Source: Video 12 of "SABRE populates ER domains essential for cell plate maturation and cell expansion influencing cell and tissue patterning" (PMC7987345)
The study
The authors delete the single SABRE gene in the moss Physcomitrium patens and use live imaging to ask where the SABRE protein acts and what it does in cell growth and cell division.

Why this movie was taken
To follow three cell components through division in living cells of the SABRE deletion mutant (∆sabre). Three greyscale panels, labelled in the frames, show separate cells from different marker lines. Left, ER: SP-GFP-KDEL, a marker of the endoplasmic reticulum lumen, single confocal focal plane. Middle, actin: Lifeact-GFP, maximum projection of a confocal stack. Right, microtubule: GFP-tubulin, maximum projection. There is no wild type panel. Images were taken every 10 min; the printed clock runs from 0 to 1930 min. Playback 5 fps. Scale bar 10 µm. The actin and microtubule panels are blank in the last frame, probably because those recordings were shorter; the paper does not say.

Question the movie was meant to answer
How do the ER, actin and microtubules behave over time in ∆sabre cells during and after division?

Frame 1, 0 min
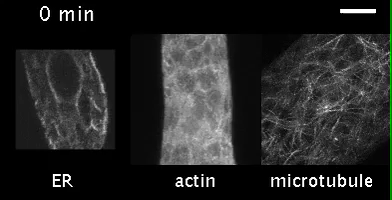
These are moss cells lacking SABRE, and none has visibly begun building a new wall. A dividing plant cell normally separates its chromosomes on a microtubule spindle, then assembles a phragmoplast between the daughter nuclei. Its microtubules guide vesicles to the midplane, where they fuse into a cell plate that grows outward to the parental wall, while actin filaments and ER membrane gather around it and help organise or guide it. When the plate is finished, this machinery normally disperses. The movie asks whether ER, actin and microtubules follow that course without SABRE, in three separate cells with no wild type alongside.

The ER lines the cell cortex and surrounds a large oval space that excludes the lumen marker, probably the nucleus within its envelope, though a vacuole could look similar in one focal plane. Lifeact shows a diffuse actin meshwork threading between dark rounded bodies, probably chloroplasts, with no band across the cell. Tubulin marks long, crossing microtubules that skirt similar bodies, an interphase-like network without a clear spindle or phragmoplast, although a few bundles converge on a brighter central spot. If the oval is the nucleus, its continuous outline suggests the envelope has not yet broken down.

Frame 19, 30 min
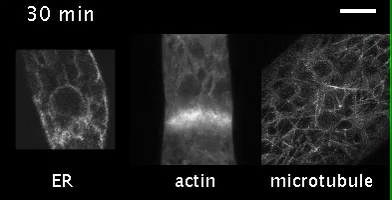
The actin-marked cell has entered cytokinesis. Lifeact first gathers into a hazy zone across the cell, becomes a dense, broad band by 20 min, then narrows into a slightly arched band reaching both side walls by 30 min. This timing and position fit phragmoplast actin condensing around a forming cell plate and expanding toward the parental wall, so losing SABRE does not prevent this step here. In dividing wild-type moss cells Lifeact also accumulates around the phragmoplast (PMC4171706). Actin elsewhere looks dimmer, perhaps as filaments are recruited to the division plane, although display scaling could contribute.

The ER cell probably still has an intact nucleus. The large oval persists to 20 min, and at 30 min a complete ER-bounded circle of the same width, about 9 µm, lies nearer the base of the field. One mother nucleus that has moved basally and rounded up is the simplest reading, because there is no plate and no second ring. ER gathers into a patchy mass on its basal side from 20 min, perhaps around the future division site.

Microtubules keep reorganising as a crossing network, without a clear spindle or phragmoplast; the three cells need not be at matching stages.

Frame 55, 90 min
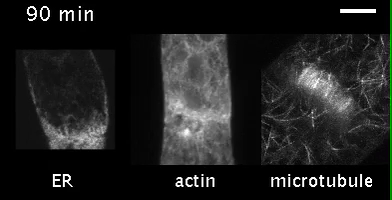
The three cells now separate into different stages. The ER cell goes through mitosis: the nuclear ring is gone by 40 min, and ER gathers into a central cloud at 40-50 min, as membrane does around a spindle after the envelope breaks down. By 60 min a straight ER sheet spans the base, probably lining a new cell plate, and at 80 min a ring at the far edge of the field is probably the apical daughter nucleus moving away. ER then piles up deeply on both sides of the plate until 90 min, leaving the cytoplasm beyond sparse. In a control division from the same study a thin ER sheet also stays at the plate, but without this deep pile, so the amount rather than the presence of ER looks abnormal.

In the actin cell, the dense band loosens after 40 min, as expected once expansion ends, but clearing is uneven. Lifeact rings a dark void near one side at 50 min, and bright patches persist around a similar void to 90 min beside a thin transverse line. Actin is probably responding to a local defect in the plate, although an organelle could make the void.

The tubulin cell dismantles its interphase network by 50 min. A rounded central haze at 60-70 min is probably a spindle lying deep in the cell, and by 80-90 min short, aligned microtubules form a phragmoplast, so these steps do not require SABRE here.

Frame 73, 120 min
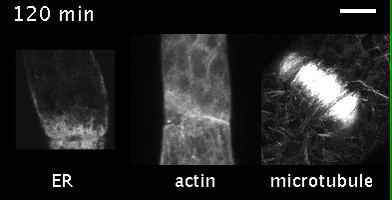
The microtubule cell is enlarging its phragmoplast, but the array is becoming uneven. Tubulin brightens steadily and the array lengthens toward both ends. Its short parallel microtubules bundle into coarse clumps by 110 min, and gaps separate it into blocks by 120 min, while microtubules elsewhere thin out, probably as tubulin is drawn into the array. Phragmoplasts normally lose microtubules behind an expanding edge; here the middle stays dense, which may mean clearance is delayed, although projection through a ring and signal saturation could hide a cleared centre.

In the actin cell, Lifeact sharpens into a thin line along one part of the division plane. On the opposite side, actin still borders a dark pocket, with a hazy wedge of actin slanting up above it. The pocket's persistence strengthens the idea of a local plate defect, without proving it.

The ER remains massed on both sides of a now clearer dark line, probably the new plate, and extends only slightly into the cytoplasm. ER retention has therefore continued about an hour after the sheet formed.

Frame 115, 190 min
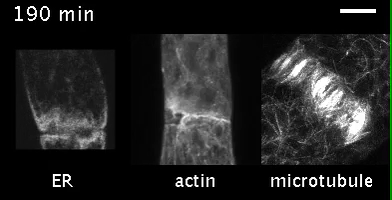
The microtubule cell is failing to clear its phragmoplast in an orderly way. Its aligned microtubules have now persisted about 100 min; in wild-type moss protonemata, phragmoplasts usually finish in well under an hour. Tubulin thins in patches from 140 min, leaving coarse bundles in separate blocks by 190 min, while the array lengthens. The central block's bundles can now be resolved, so saturation no longer explains its density, though projection through a ring still might. Crossing microtubules return to the cytoplasm, so an interphase-like network is probably rebuilding before the phragmoplast has gone.

In the actin cell, Lifeact breaks into patches near 140 min, then sharpens into a line that hooks around the persistent dark pocket. The new wall may be detouring around a gap.

The ER now lies as two layers across a clear dark line, probably the maturing wall. It thins beneath the line, but its deep cap above remains: retention is easing unevenly.

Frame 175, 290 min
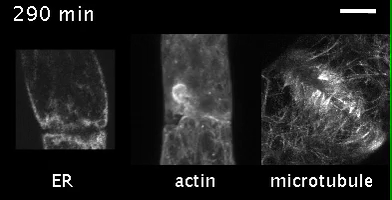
The microtubule cell is finally taking its phragmoplast apart, but in fragments. Its bright blocks shrink and dim from 200 min, and the remaining microtubules splay out of parallel. A dark seam splits the central block by 240 min, and by 290 min a wider gap separates bundles near one end. The seam is probably the cell plate, or a midzone that microtubules have left. Remnants still flank it about 200 min after the array formed, while the surrounding network thickens, so the overlap of division and interphase arrays continues.

In the actin cell, the hooked line persists to 270 min, with cables below converging on the hook, then weakens. By 290 min Lifeact forms a bright ring about 4 µm across, just above the dark pocket and joined to it by haze. Actin is probably coating a vacuole or membrane body near the defect; its cargo is unknown.

The ER's deep cap thins to a patchy layer by about 240 min, so retention is mostly resolving. The dark gap between ER layers then widens, perhaps as wall material accumulates.

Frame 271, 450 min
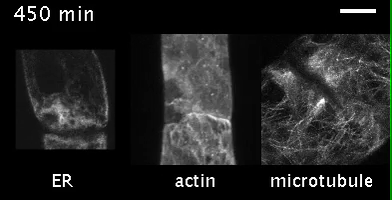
The microtubule cell now splits its lingering array into two sides. The bundles first brighten again at 310 min, so the dismantling I described was not steady. A tubulin-free channel then opens along the division plane and is 2-3 µm wide from about 380 min, probably a thick cell plate or wall, which supports my plate reading of the seam. Tubulin on one flank fades to haze; on the other it persists as foci with tails into the interphase network. The channel is lost toward one end, where the wall may be incomplete or hidden by overlying microtubules.

The actin cell opens a second void where actin had just formed a ring. The ring disperses into a cloud by 310-320 min, and from about 350 min a rounded dark void overlaps its position against the same side wall, enlarging by 450 min. Actin may have coated membrane that was delivering or enclosing wall material there, though a vacuole could have occupied the site. A smaller, crescent-shaped actin ring flashes just above the hooked line at 440 min and is gone 10 min later, so such coats recur.

The ER cell rebuilds its deep cap from about 340 min, now enclosing dark pockets. I was wrong that retention was mostly resolving: ER accumulation at the new wall recurs.

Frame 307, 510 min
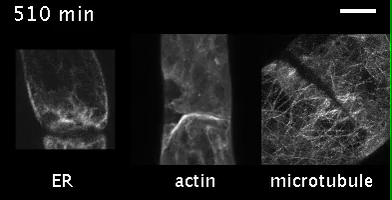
The microtubule cell is moving toward interphase without yet finishing. The bright focus beside the new wall splays out around 470-480 min and is gone by 490 min, the haze on the opposite flank fades, and long crossing microtubules now fill both sides. The tubulin-free channel is straighter, sharper and reaches farther along the division plane, consistent with a maturing wall. Tubulin stays dense at one end and clustered where the channel narrows toward the other, so clearance is incomplete about 420 min after the phragmoplast formed.

In the actin cell, the hooked line breaks up at 460 min, then re-forms by 470 min as a smooth, bright arc that lengthens down into the lower cell. Actin is probably bundling along the cortex beside a bent wall, reinforcing or repairing it, though projection could flatten a tilted surface into this arc. Both dark voids remain above it.

The ER cap fluctuates and ends shallower, with strands reaching into the cytoplasm, but stays massed at the wall. In one corner, where new wall meets side wall, a rounded ER-poor body about 5 µm across becomes clear by 490 min and persists. It may be a vacuole, an organelle or the start of a wall deposit.

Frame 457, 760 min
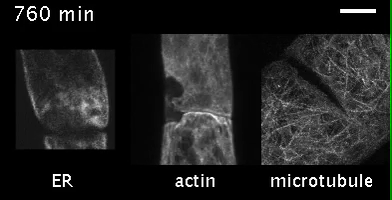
The microtubule cell clears its division plane only after one more relapse. Bundles brighten beside the wall at 550 min, and from about 570 to 650 min a dense patch of fine microtubules on one flank stays about twice as bright as the network. It loosens and is gone by 710-720 min, leaving an even interphase network about 10 h after the phragmoplast formed. The patch may reflect renewed local nucleation at a defective wall. The tubulin-free channel still tapers out before the far end.

In the actin cell, the arc's downward arm repeatedly shortens and re-extends, a small Lifeact loop forms beneath the arc around 670 min and merges back, and a thin dark seam now separates the two cells on the intact side. The upper void is sharply rounded and darkens from about two thirds to one third of the surrounding signal. A vacuole should keep bright cortical cytoplasm above and below it in a projection, so material displacing cytoplasm through the cell depth is more likely. Another recording of this mutant shows brown material swelling from the division plane over similar hours.

The ER cap retreats from the wall from about 590 min. The ER-poor zone beneath grows from the rounded corner body until it spans much of the wall, and the cap shifts toward one side. Focal drift may exaggerate this.

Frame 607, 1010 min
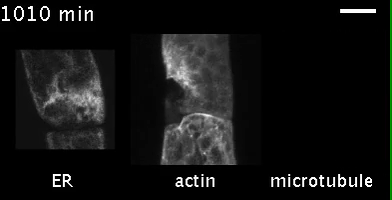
Without SABRE, the cytoplasm beside the new wall keeps remodelling many hours after division, even where microtubules have settled. Tubulin keeps an interphase network on both flanks through 1000 min with no further relapse. Its dark channel still tapers out before the far end, so that end remains unresolved when this recording stops.

In the actin cell, Lifeact builds up above the upper void, becoming a dense tangle along the side wall and void rim from about 930 to 1010 min while the rest of that cell dims. The void darkens to about a fifth of the cell's signal, and the actin-bearing strip between the two voids dims but survives. Actin is probably directing secretion or repair where cytoplasm is being displaced by wall material, though a stress response is possible. The arc below persists around the domed end of the lower cell.

The ER-poor zone appears to refill within one step, 840 to 850 min, as the dark gap at the wall narrows from about 5 to 3 µm and the neighbouring cell sharpens. A change of focus explains this better than ER rushing in. In the new plane a rounded ER-poor domain, about 6-7 µm across, still fills the same corner, with ER threading around smaller pockets beside it. ER then thickens into an uneven band above by 1010 min.

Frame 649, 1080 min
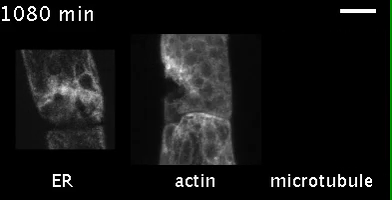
Without SABRE, the actin-marked cell mounts brief, very local actin bursts around the faulty wall. Lifeact condenses along the upper void's rim by 1030 min. A separate bright structure then appears against the side wall below that void, becomes a bar about 3 µm long at 1040 min, and is gone by 1050 min. A short streak flashes just above the arc at 1060 min. Such bursts probably reflect rapid actin assembly at damaged or remodelling membrane, perhaps driving secretion, though stress-induced bundling could look the same. By 1080 min the rim tangle loosens and meshwork surrounds probable chloroplasts again.

Actin-bearing cytoplasm is clearer again below the upper void, while the void itself stays dark. Both cells dim together during the bursts and recover by 1070 min, so display scaling probably explains this and part of the earlier dimming.

The ER remains massed in an arched band set back from the wall, and from about 1050 min encloses a rounded body roughly 4 µm across, possibly a vacuole or chloroplast. The older ER-poor domain still occupies the corner beneath the band.

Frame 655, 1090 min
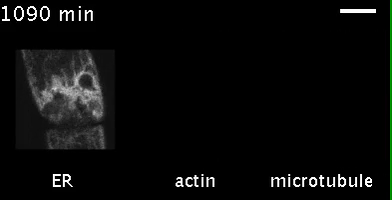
The ER is still remodelling quickly beside the new wall, about 17 hours after membrane first lined it. Over these 10 min the rounded body becomes enclosed by a fuller, brighter ER ring, still joined to the band. ER wrapping a vacuole or chloroplast is most likely, though a small focal shift through its middle could also complete the outline in this single plane. The arched band breaks into coarser clumps, with short strands reaching into the cytoplasm, and a small ER patch brightens where the new wall meets the side wall. The area between band and wall stays relatively ER-poor. ER is therefore rearranging locally without returning to an even network.

The actin recording has ended, so its blank panel does not mean actin was lost. When last seen, Lifeact still bordered the upper void and lined the arc, leaving it unknown whether that cell ever resolved its wall defect.

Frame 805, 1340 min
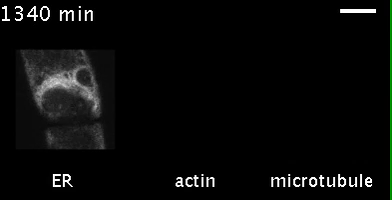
The ER is withdrawing from the region beside the new wall and packing into a dense cap above it. The rounded ER-poor domain in the corner, about 7 µm across near 1170 min, widens as the strands and patches next to it disappear after about 1210 min. By 1250 min the ER clumps have fused into an arch, and by 1340 min a smooth, thick crescent caps one dome-shaped ER-poor domain about 15 µm wide. Faint marker signal remains inside, with one small spot that stays in place from about 1170 min and a second from about 1230 min, both moving less than 0.5 µm. Spots in a fluid vacuole should wander, so membrane held in a stiff deposit is more likely. At 15 µm the dome is also too wide for the nucleus, which measured about 9 µm before division. The cell across the wall keeps only sparse ER, so the accumulation stays one-sided.

The separate rounded body swells from about 4 to 6 µm by 1210 min, then shrinks back. Its smooth, dark, changeable outline favours a vacuole over a chloroplast, though a nucleus drifting through the plane could also seem to grow. A smaller ER-lined compartment against the opposite side wall is present around 1210 min and gone by 1250 min, so membrane remodelling continues about 20 hours after the ER sheet formed.

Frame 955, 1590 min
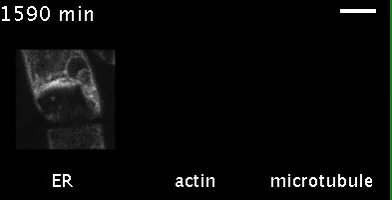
The ER cap is being remodelled from a thick pile into a thin, compact sheet over the dome-shaped domain. The cap first peaks and thickens, and by about 1450-1460 min a rounded ER mass bulges from it. By 1500 min this is an oval with a dark interior, about 6 µm long, perhaps an ER whorl or ER wrapping an organelle. It is gone by 1540 min, and a smooth, narrow layer remains at 1590 min, while ER thickens along one side wall.

The domain loses about half of its faint lumen signal relative to the cell across the wall, making ordinary ER-bearing cytoplasm less likely. The earlier central spot keeps its place throughout, and another that appears near the dome's top around 1430 min is equally still, moving less than 0.5 µm. Fixed spots fit membrane trapped in a wall-like deposit, as suspected in the actin cell's void, better than a fluid vacuole, but the domain's contents are not labelled.

The neighbouring rounded body becomes two compartments by 1540 min, the darker one about 6.5 µm across by 1590 min, probably through vacuole remodelling, though focal drift could reveal a second one.

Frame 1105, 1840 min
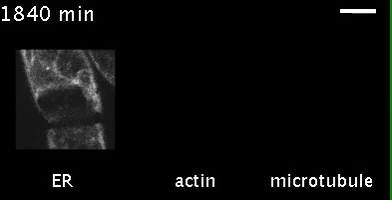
The ER is thinning its cap above the dome-shaped domain, nearly 30 h after it first lined the new wall. The smooth sheet thins from about 1670 min, and its membrane gathers at one shoulder, where an elongated mass slants into the cytoplasm by 1750 min. That mass is gone by 1800 min, leaving a faint, thin layer. ER stays as a dense wedge along the opposite side wall.

The domain keeps nearly the same outline while the ER around it is rearranged. It therefore probably holds its own shape, as a wall-like deposit would, although a stable vacuole remains possible. Its spots dim by about 1710-1730 min without having moved, so trapped membrane may be breaking down or its marker bleaching.

The larger rounded compartment grows to about 8 µm, and its interior gains faint signal and structure from 1710 min. A nucleus moving into the plane would fit this size, which is close to that of the nucleus before division, as well as a vacuole does. Display rescaling as the cap dims could lift this signal and that of the cell across the wall.

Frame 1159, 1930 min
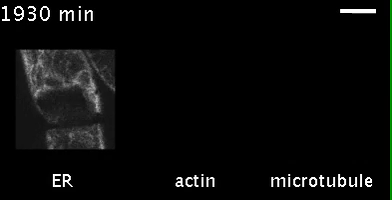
The ER keeps rearranging within the cytoplasm but does not fully leave the domain beside the new wall. A thin layer still covers the domain at 1930 min, about 31 h after the ER sheet formed, and the wedge along the opposite side wall stays dense. Above them, strands form and dissolve between frames, as a living, mobile network would. The large compartment's rim blurs and returns while its interior keeps faint texture, so it may be a nucleus or a vacuole seen through overlying ER.

The domain holds its outline. A fine ER strand along one side wall and faint signal at its lower corner suggest that some cytoplasm surrounds it. Its lasting shape and earlier fixed spots fit a wall-like deposit better than a vacuole. In a brightfield recording of this mutant, brown material at the new wall also swells into a smooth dome that persists for many hours. Across the wall, ER is fairly even.

Overall, without SABRE all three components reach the division plane, but actin and ER stay abnormal there for many hours, while microtubules clear late, after relapses. A wild-type cell recorded for the same study clears its phragmoplast within about half an hour of forming it, so the delay seen here is large.

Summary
A dividing moss cell normally builds a phragmoplast, whose microtubules guide wall vesicles to the midplane with help from actin and ER, then disperses it. In these ∆sabre cells assembly works, but the aftermath is prolonged. Actin gathers into a band across the cell by 20-30 min. In another cell the nuclear ER ring disappears by 40 min and ER lines the division site by 60 min. The phragmoplast, in a third cell, forms by 80-90 min.

Its microtubules fragment from 140 min, leave a dark channel 2-3 µm wide by about 380-450 min, relapse on one flank from 550 to about 650 min, and clear by 720 min. Actin skirts a dark pocket present from 50 min, forms a hooked line, then a bright arc by 470 min. A second void opens from about 350 min where an actin ring had formed at 290 min, and darkens over hours. Local actin bursts occur at 1030-1060 min before the recording ends. ER repeatedly accumulates beside the wall. A rounded ER-poor body in one corner, clear by 490 min, widens into a dome by 1340 min that persists to 1930 min. The voids and dome are probably wall-like deposits, though vacuoles are not excluded.

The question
Partly answered. All three components reach the division plane, so SABRE is not required for that step in these cells. Afterwards, ER masses at the new wall and recurs there (90, 190, 1090 min), and ends bordering an ER-poor domain (1930 min). Actin lingers along a bent, apparently defective wall (190, 760 min). Microtubules persist in uneven blocks (190, 290 min) but regain an interphase network (760 min).

This movie has no wild type and only one cell per marker. In other recordings from the study, a wild-type phragmoplast is gone within about 30 min of forming, and control ER keeps a thin sheet at the plate rather than a deep pile. The microtubule delay and the ER pile therefore look abnormal; actin has no such comparison here. The movie cannot show which component fails first, because the markers are in different cells. The single ER plane and the projections limit interpretation; the ER seen refilling its zone at 840-850 min is probably a focus change.

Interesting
1. The actin cell's sharp-edged voids and the ER cell's dome may be the same defect: misplaced wall material displacing cytoplasm. Fairly sure for actin, where the upper void falls to about a fifth of the cell's signal despite projection. Moderately sure for ER, where small spots inside stay put for hours. Other recordings of this mutant show brown material doming from the new wall and a compact, callose-stained mass at a side wall. Test by imaging these markers together with aniline blue, calcofluor and a membrane dye, and by electron microscopy.

2. Microtubules reappear on one flank of the wall at 550-650 min, hours after the phragmoplast began to break up. A faulty wall may trigger renewed nucleation. The relapse is clear in this cell; its cause is a guess. Test by imaging γ-tubulin and microtubule plus-end markers beside wild type, and by wounding walls with a laser.

3. Actin forms a short-lived ring about 4 µm across (290 min), and about an hour later a void opens at that place. Actin coats may mark where material is delivered or membrane repaired, or reflect stress. Low confidence, from one case. Test by co-imaging actin with exocyst, plasma-membrane or vacuole markers, at shorter intervals, with and without latrunculin.

